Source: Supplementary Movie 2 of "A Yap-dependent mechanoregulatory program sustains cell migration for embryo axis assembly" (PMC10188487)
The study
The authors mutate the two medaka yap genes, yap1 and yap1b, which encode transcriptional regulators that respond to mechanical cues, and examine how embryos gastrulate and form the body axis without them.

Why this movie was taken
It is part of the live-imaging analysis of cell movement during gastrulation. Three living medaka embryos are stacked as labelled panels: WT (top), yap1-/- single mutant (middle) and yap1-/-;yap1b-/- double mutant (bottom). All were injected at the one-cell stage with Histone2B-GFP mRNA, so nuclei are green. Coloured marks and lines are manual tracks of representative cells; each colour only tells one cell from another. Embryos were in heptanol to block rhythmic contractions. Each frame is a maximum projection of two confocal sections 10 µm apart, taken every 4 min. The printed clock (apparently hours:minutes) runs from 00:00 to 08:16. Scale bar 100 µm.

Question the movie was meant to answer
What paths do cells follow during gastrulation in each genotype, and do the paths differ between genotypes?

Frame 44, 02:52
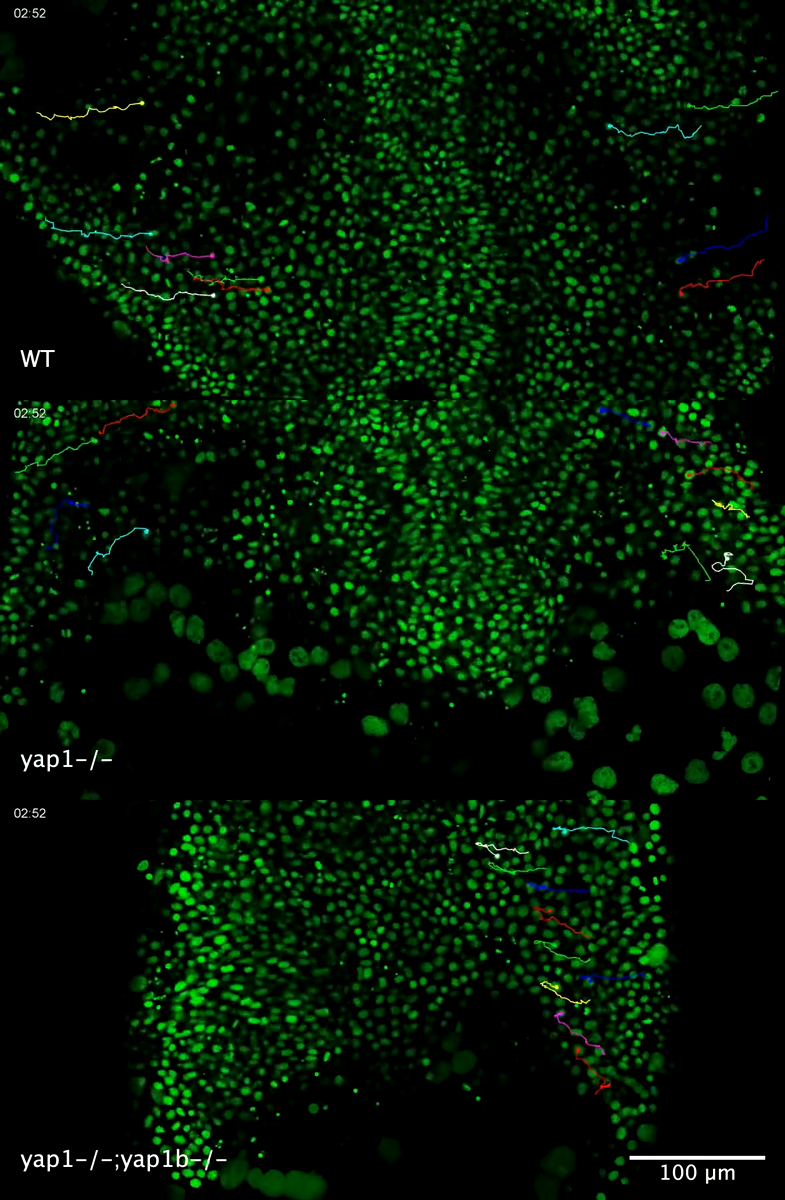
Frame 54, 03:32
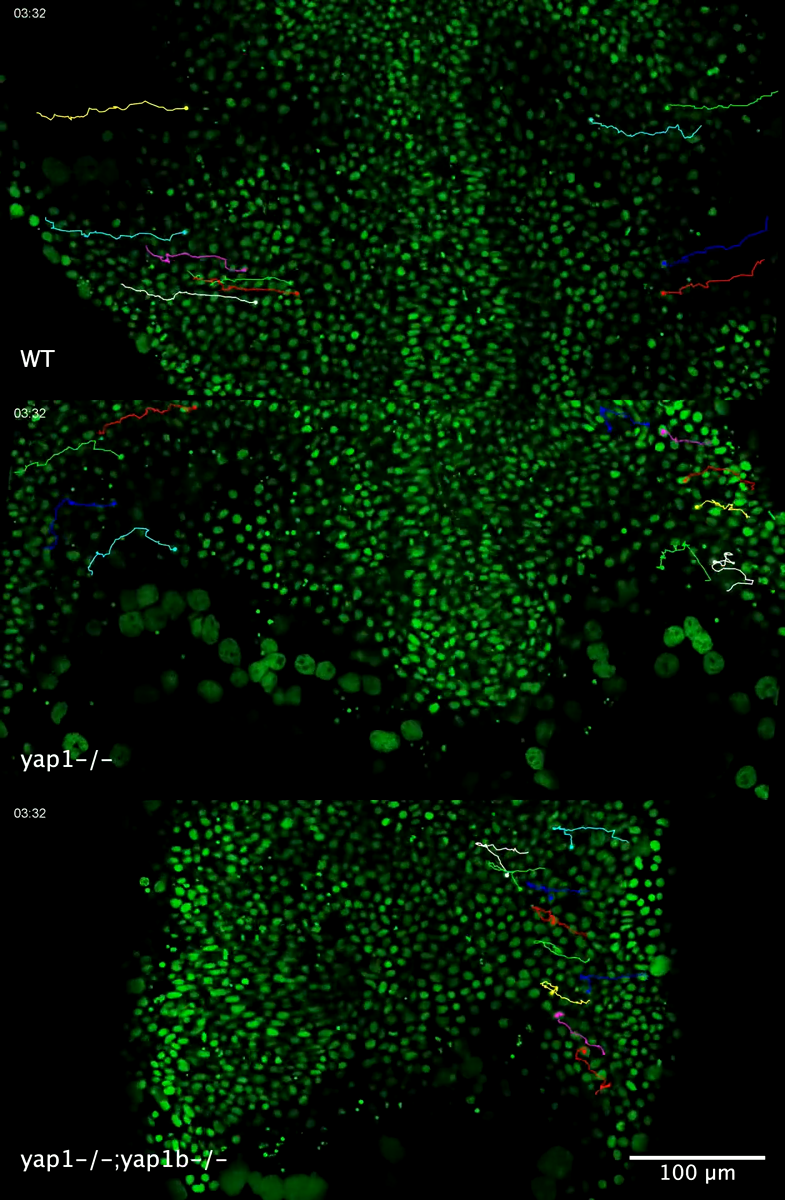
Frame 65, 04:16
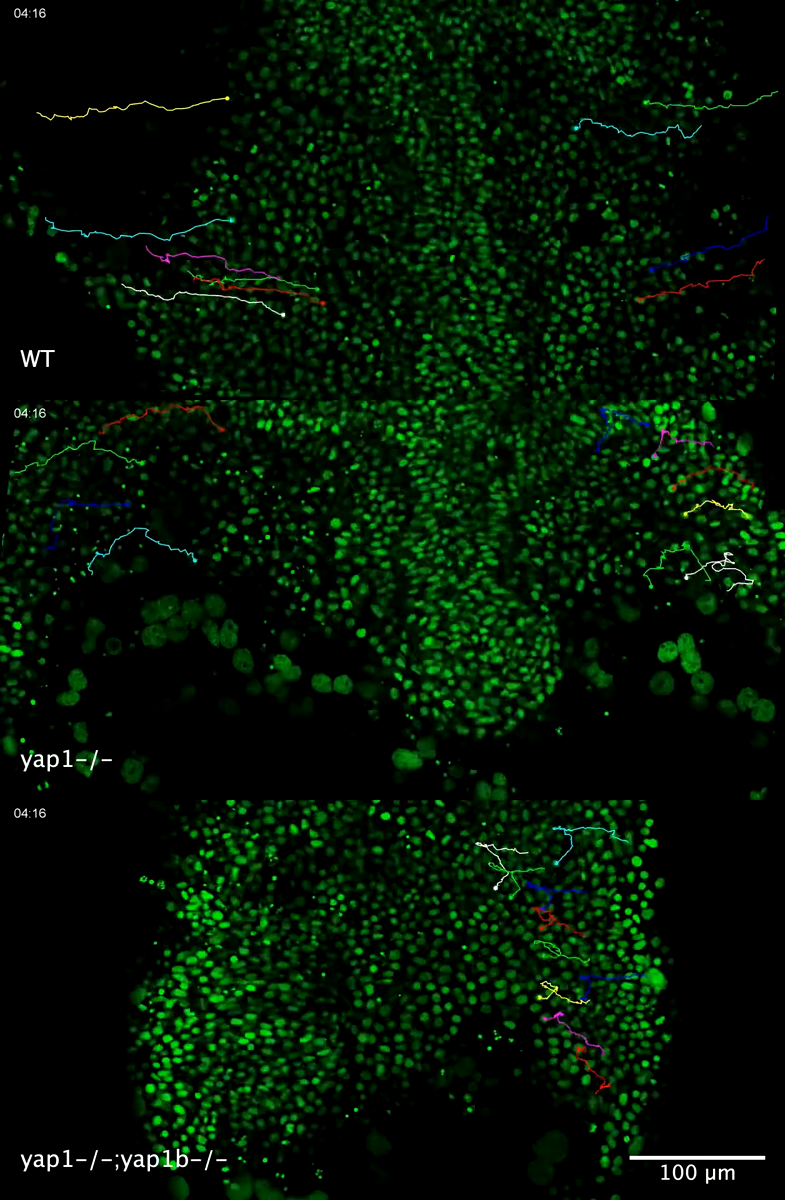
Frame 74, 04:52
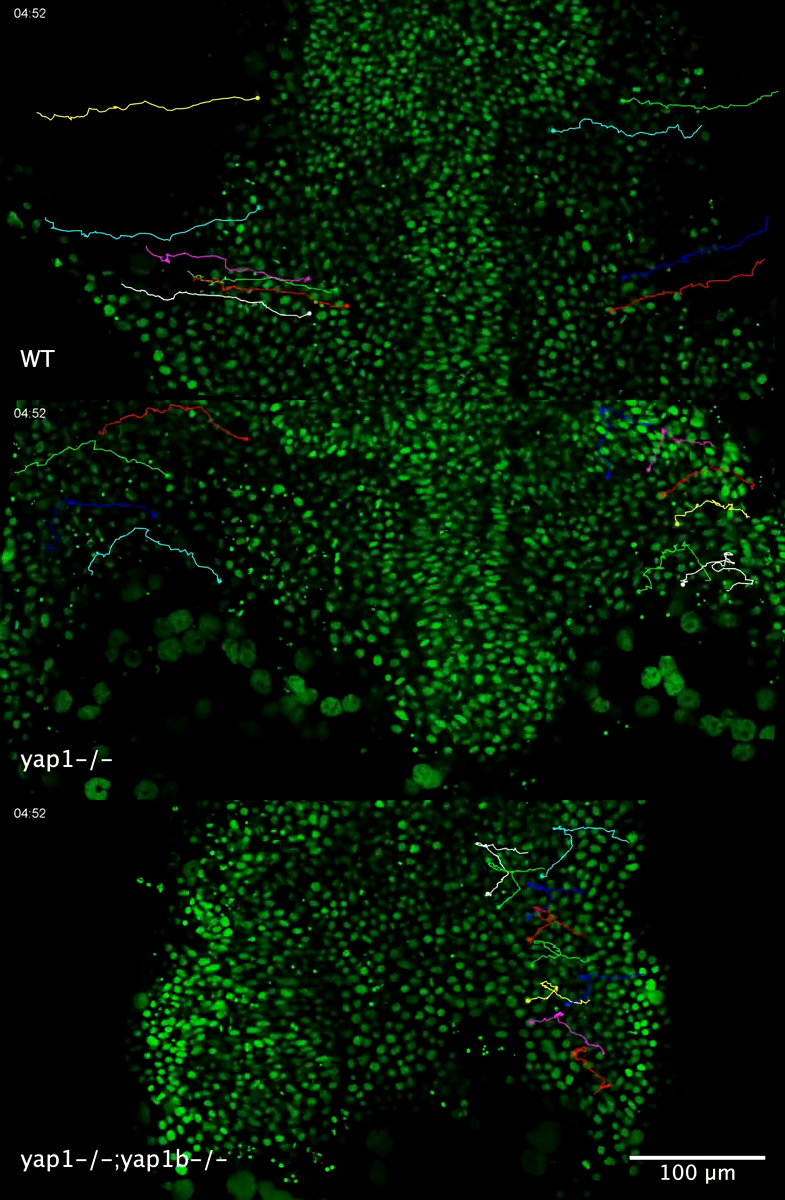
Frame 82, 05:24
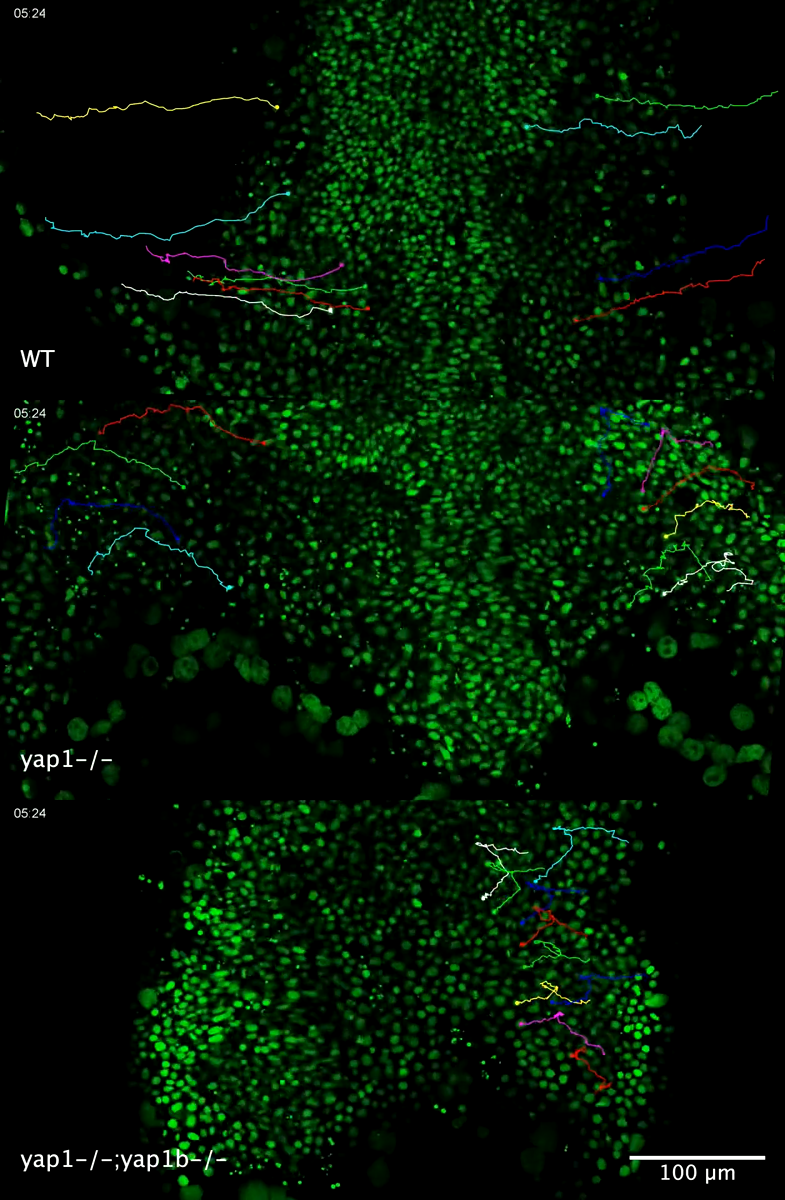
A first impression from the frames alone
Flank cells in the yap1 mutant switch from inward to tailward travel one after another, starting with the cell nearest the column. Seen: these cells do not stall at random. The most medial marked cell runs inward, stops, then turns sharply along the axis at about frames 46-53. Its lateral neighbour makes a similar bend at about 57-64. The next cell out curves over from about 60, and the one beyond it from about 71-78. The medial cell then bends inward again first, at about 85-92, and its neighbour follows at about 99-106. Inference: a change of direction that spreads outward from the column suggests a collective flow or cue crossing the flank. It could be traffic blocked at the column and redirected, drag from the extending axis, or a guidance field arriving late. This differs from the notes' reading that single cells lose directional persistence. Yolk nuclei nearby also drift along the axis at times, so part of the turn may be passive.

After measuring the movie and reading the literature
Yap1-mutant flank cells turn with surrounding tissue
In one yap1-mutant fish embryo, side cells that turn tailward one after another do so together with their neighbours while all the visible tissue shifts tailward, and the turning order holds in only part of one side, so it is not a general wave spreading from the body axis.

What could not be tested comes first: there is one yap1 single-mutant embryo, no fixed landmark, no depth series and no perturbation, so cause is open.

The reader saw four marked flank cells switch from inward to tailward travel in sequence from the axis outward. By a 20-degree criterion all four turn in that order (frames 31, 36, 38, 48); by 45 degrees the outer two swap. The second, inward bend comes at 91-95 in all four, nearly together.

Unmarked nuclei show that these turns are not individual. Between early (frames 5-30) and later (46-86) periods, 17 of 18 right-flank boxes, 20 of 22 left boxes and 4 of 8 column boxes reverse from headward to tailward, and 48 of 48 are tailward later. Marked cells follow their neighbours (r 0.88 and 0.78), and neighbours reproduce the order of all four. Subtracting column or yolk-nucleus motion removes the average turn of each zone, one of the reader's own refutation tests, although the two most medial cells keep a part.

My simpler account, one uniform tailward flow added to unequal inward speeds, does not suffice. It predicts onsets of 30, 30, 35 and 29, not the observed order, and column speed explains only 19-50 percent of each right cell's variance and none for two left cells. Order also persists after column subtraction. So part of the sequence is a local tissue pattern: in the headward right strip, onset is delayed laterally (40, 40, 44, 58). It is not general. The middle strip shows no order, the left flank runs the other way, the column at that level turns near 55, usually after the medial flank, and the few long tracks show no significant dependence on distance. A signal radiating from the column is therefore poorly supported.

What drives the tailward shift is inferred only. Column stretching in every epoch, earliest onset at its tail end and the wide, late-closing margin in Fig. 1 suit axis extension and late spreading. But a rigid translation and rotation can absorb the mean turn, and the axis-less double mutant reverses in 49 of 51 boxes, while WT does so in 9 of 73, being mostly tailward already at a different level. Embryo rolling remains possible.

The paper plots these paths in Fig. 2B as lower directional accuracy and does not quantify single mutants. Shared epiboly, convergence and extension flows are known from zebrafish. The remaining value is a caution about reading bent tracks as poor single-cell steering.

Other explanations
1. Cue, blockage or drag spreading outward from the column. For: 4 of 4 marked cells in order at 20 degrees; the order survives column subtraction; headward right strip 40, 40, 44, 58. Against: no order in the middle right strip, reverse order on the left, the column at the headward level turns at 55 (interval 34-57), usually after the medial flank, and long tracks show no dependence. Marked cells also differ in head-tail level. About 12%. A local delay limited to part of one flank is real; its cause is unknown.

2. Rolling or stage drift. For: fitting one translation plus rotation per time point leaves the zone means at -0.05, 0.07 and 0.02 px/frame in f46-86, so a rigid motion can account for the mean turn; the axis-less double mutant also reverses in 49 of 51 boxes. Against: column onset is staggered, the column stretches in 8 of 8 epochs, and right yolk nuclei move tailward (+0.94) while cells move headward early. About 35% as the main source.

3. Passive carriage by the yolk layer. For: yolk nuclei go tailward at least as fast during the turn (1.62-1.63). Against: opposite motion before frame 40; yolk nuclei may be carried themselves. Direction untested.

4. Loss of single-cell persistence (the paper's reading). Early looping of the white cell fits; local agreement before frame 44 is weaker (r 0.44 and 0.64). Frame 44-110 turns are shared with neighbours. It may explain the early part.

5. Tracking or overlay artefact: unlikely, unmarked nuclei reverse too.

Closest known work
Nearest opened: PMC8481280 (passages), whole-embryo zebrafish velocity fields with epiboly as posterior translocation, convergence as lateral translocation and extension as anterior translocation, and left-right curl. Same: neighbouring cells share changing head-tail and inward flow. Different: zebrafish, no yap mutant. Left as new: only a description of a headward-to-tailward reversal in one medaka yap1-/- embryo, with a local lateral delay on one side.

PMC10188487 (source, opened): same tracks, read as lower directional accuracy; no shared flow or single-mutant quantification.

PMC6023614 (passages): zebrafish MZpitx2c mutants with less persistent late migration; no turning sequence in the passages read.

PMC4720436 (Porazinski): could not be opened; known only through the review file and source citation as reporting delayed blastopore closure in medaka yap1 mutants.

PMC13199485: title and abstract only, timing of convergence and extension in zebrafish. Hirose et al. 2004 on medaka movements is cited in the review file, not read.

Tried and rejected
Colour-dot head tracking stuck on blue, yellow and white; replaced by path-following. White was recovered only from about frame 50, right green not at all; neither is used for timing. Coarse onset grid was noisy; replaced by denser grids, long tracks and bootstrap. A one-flow model (column speed plus own inward speed) was tested and rejected as the source of the order. Rigid-motion removal did not exclude rolling. WT comparison: the tailmost right flank heads 21-48 degrees tailward through frame 67, so oblique motion is not mutant-specific, but levels differ. Left yolk nuclei are few (6-34 samples per mid-to-late epoch). Two-section projection may mix layers.

